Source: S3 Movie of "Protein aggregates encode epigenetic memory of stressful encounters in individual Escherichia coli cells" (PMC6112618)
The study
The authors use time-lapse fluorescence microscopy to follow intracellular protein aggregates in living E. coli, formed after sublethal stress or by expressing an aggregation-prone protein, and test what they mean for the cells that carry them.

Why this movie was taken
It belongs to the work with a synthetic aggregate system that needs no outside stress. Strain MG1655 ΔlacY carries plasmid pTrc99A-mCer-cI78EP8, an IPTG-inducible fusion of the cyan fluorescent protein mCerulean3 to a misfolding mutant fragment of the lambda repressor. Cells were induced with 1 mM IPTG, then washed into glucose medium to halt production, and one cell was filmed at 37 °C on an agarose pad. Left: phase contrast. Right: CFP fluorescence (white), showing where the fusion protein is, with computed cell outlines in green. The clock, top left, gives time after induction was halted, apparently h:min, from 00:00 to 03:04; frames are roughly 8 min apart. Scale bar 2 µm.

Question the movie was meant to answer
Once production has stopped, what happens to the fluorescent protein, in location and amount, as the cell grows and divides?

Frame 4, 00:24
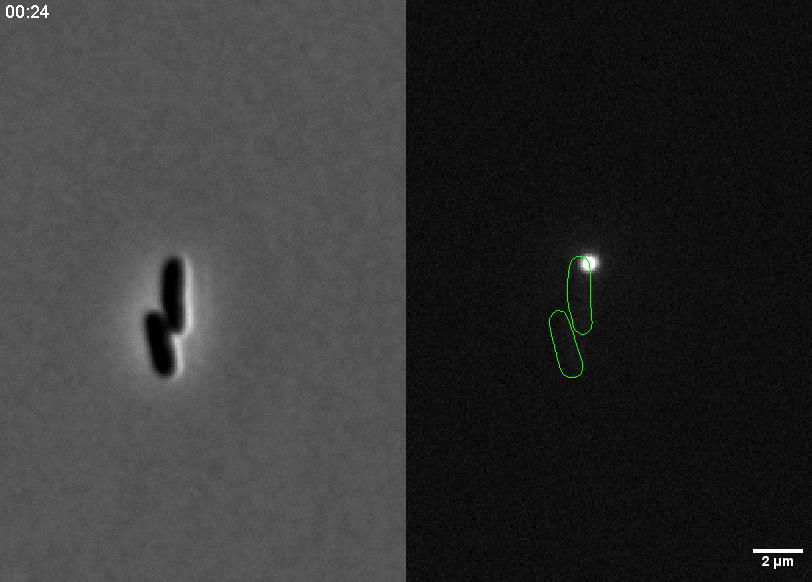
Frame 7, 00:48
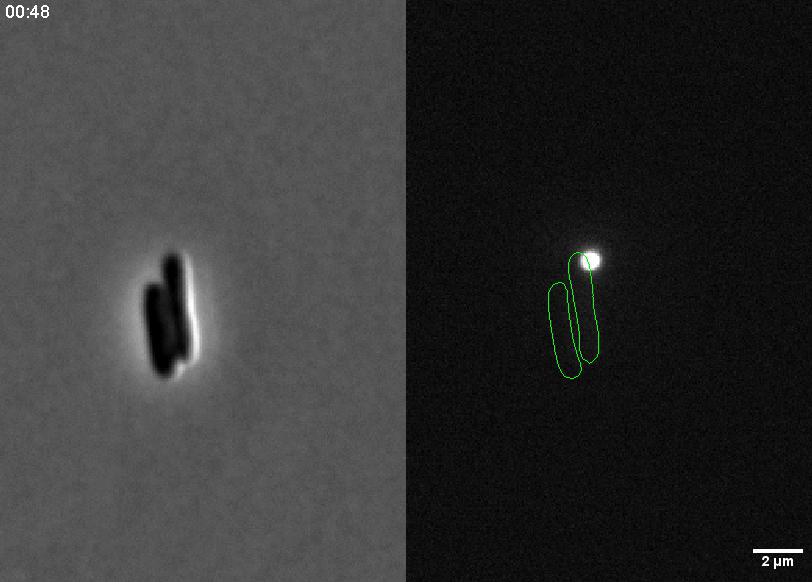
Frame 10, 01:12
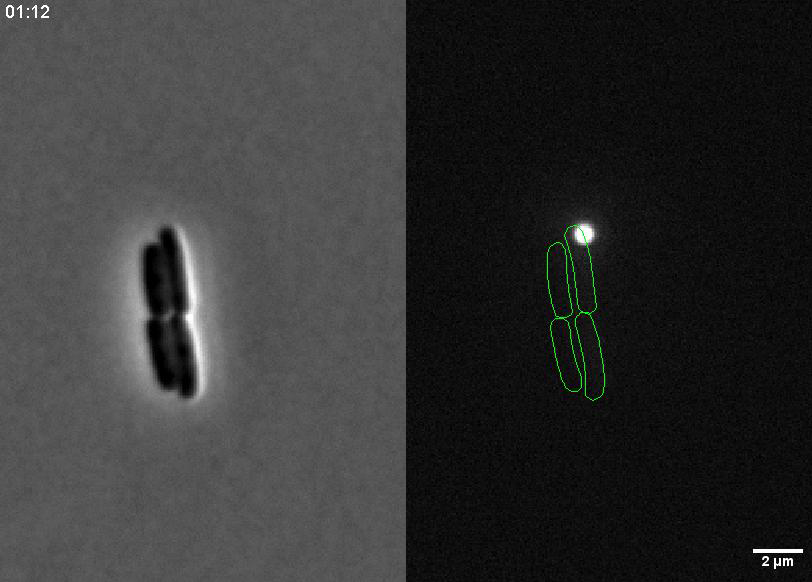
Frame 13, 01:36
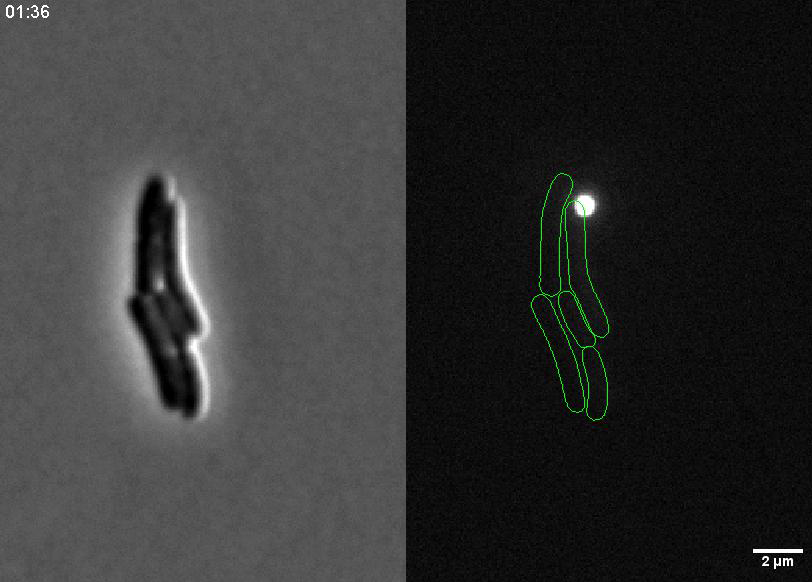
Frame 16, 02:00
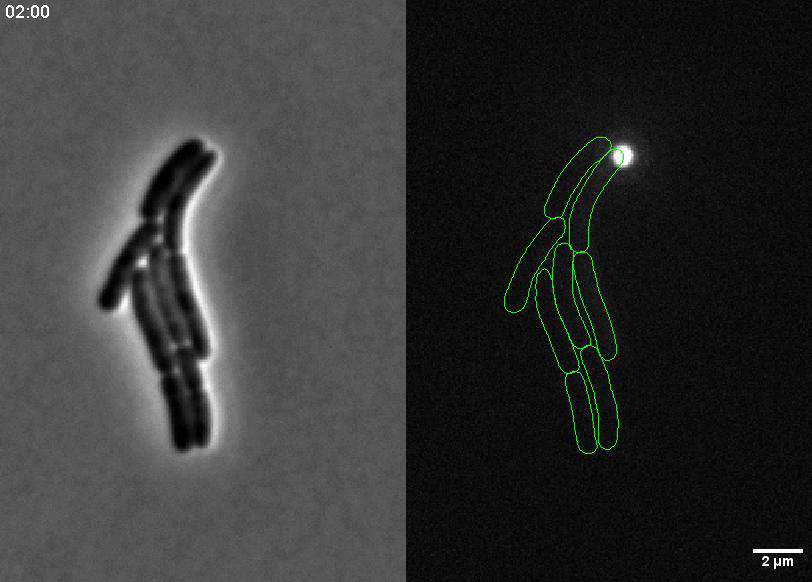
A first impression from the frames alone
A diffuse fluorescent pool appears only in the carrier and persists despite repeated dilution. Seen: carrier cytoplasm is level with its sister at 00:08, nearly twice as bright by 00:24, and stays at about that level or above through repeated growth and division. The pool in its newest sisters fades as they grow. Known: without a source, a stable soluble protein is diluted by growth. Inference: the carrier has a source that aggregate-free cells lack, and the aggregate is the obvious candidate. It may be leaking protein slowly while its own brightness does not visibly fall. Scattered light from the bright focus may contribute, but cannot easily explain the signal in a separated, angled sister at 02:32.

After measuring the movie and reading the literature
Aggregate-bearing cell keeps a faint glow despite dilution
In this one filmed colony, the bacterium that keeps the bright clump of misfolded protein also has a faint glow through its whole body that rises as it grows and divides; the source paper already reports this gradient in this movie and attributes it to protein released from the clump, a cause the movie itself cannot test.

What cannot be tested here comes first. Whether protein leaves the aggregate needs bleaching, a translation block or chaperone mutants; this movie has none, it follows one carrier lineage, and its focus is clipped.

When an E. coli cell stops making an aggregation-prone protein, the fluorescent clump stays at one old pole and one descendant carries it. The first reader saw a dim glow through that carrier's cytoplasm that growth does not dilute. A very bright spot scatters light, so I compared each cell's interior with cell-free agar, and with other cells, at the same distance.

The glow is real, but later and less exclusive than described. At 00:08 to 00:24 the corrected carrier is not above its sister; the reported early doubling is largely halo. From 00:40 the carrier exceeds every neighbour at similar distance, in 19 of 19 frames and 23 of 23 pairs. The excess is flat along its length and rises to about 15 by 03:04, while the colony grows about 13-fold. Late in the movie it climbs while the halo is level or falling. Scatter cannot do this.

Several measurements go against the original wording. The carrier is the brightest fragment in only 14 of 23 frames; recent sisters sometimes match or exceed it. Two followed sisters do not clearly fade. Distant cells remain a little above background instead of diluting away. The aggregate also brightens: clipped flux rises 2.6-fold and halo about 3.5-fold, mostly before 01:36, without signs of rescaling or refocusing. Late synthesis, maturation or loss of quenching could contribute.

Something linked to the carrier must feed or protect the pool. Release from the aggregate is the simplest reading and I put it at about 65%; it is inference.

Both native-aggregate movies show a gradient around focus-bearing cells, but with a reporter still being made and a pool that falls, not rises.

The source paper reports this finding and cites this movie: a gradient from aggregate-bearing cells, attributed to disaggregation because production was halted. Fig 6A shows the tail and Fig 6B a carrier lineage that brightens. S4 rules out a promoter response for the native reporter only. Release from inclusion bodies after synthesis arrest was known in bulk (PMC552319).

The observation is partly confirmed and not new. What remains is the aggregate brightening after the halt, seen in this one lineage, which my searches of the paper did not find discussed.

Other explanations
1) Scattered light from the focus. Test run: equidistant neighbours dimmer in 23 of 23 pairs, flat profile along the carrier, separated sister stays bright, pool rises late while halo is level or falling (correlation -0.74). For: halo explains the 00:24 report, and halo and pool rise together early. As whole explanation 3%.
2) Continuing synthesis or slow chromophore maturation after the wash, with the product held or protected in the carrier. For: focus light rises 2.6-fold (clipped flux) to about 3.5-fold (halo), and distant cells stay at 2-5 instead of diluting. Against: those cells stay dim, so it also needs a carrier-specific step. Autofluorescence could explain their level. Untested. Main source 22%; contributor about 35%.
3) Slower growth of the carrier with no source. Test: pool concentration rises, which slower dilution cannot give. 2%.
4) Carrier-specific autofluorescence, slower proteolysis of the fusion, or display scaling. Noise and distant cells argue against scaling; the others are untested. 8%.

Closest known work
Nearest: PMC6112618 (source, opened): same movie, gradient and conclusion; left as new are only the equidistant-neighbour control, the measured rise, and the focus brightening. PMC552319 (passages opened): ClpB/DnaK-dependent dissolution of alpha-glucosidase inclusion bodies into the soluble fraction after synthesis arrest; same process, in bulk, no single cells. PMC12802146 (passages opened): DnaK-msfGFP aggregates and mean level rise in E. coli mother cells; a chaperone reporter, not released substrate. PMC10536567 (passages opened): synthetic aggregates in B. subtilis; no gradient in the passages read. PMC11072981: requested, not in the collection.

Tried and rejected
Halo as whole cause: rejected from 00:40 by 23 of 23 neighbour pairs, untestable this way earlier. Rescaling or refocusing: early noise constant, phase edges not sharper. Pool as a fixed fraction of the focus: pooled correlation 0.47, -0.74 from 01:36. Fading of sisters: not demonstrated. Full automatic lineage tracking: outlines fragment the cells, so the carrier was identified by position by eye in each frame. Focus peak: clipped, so halo and clipped flux are proxies.

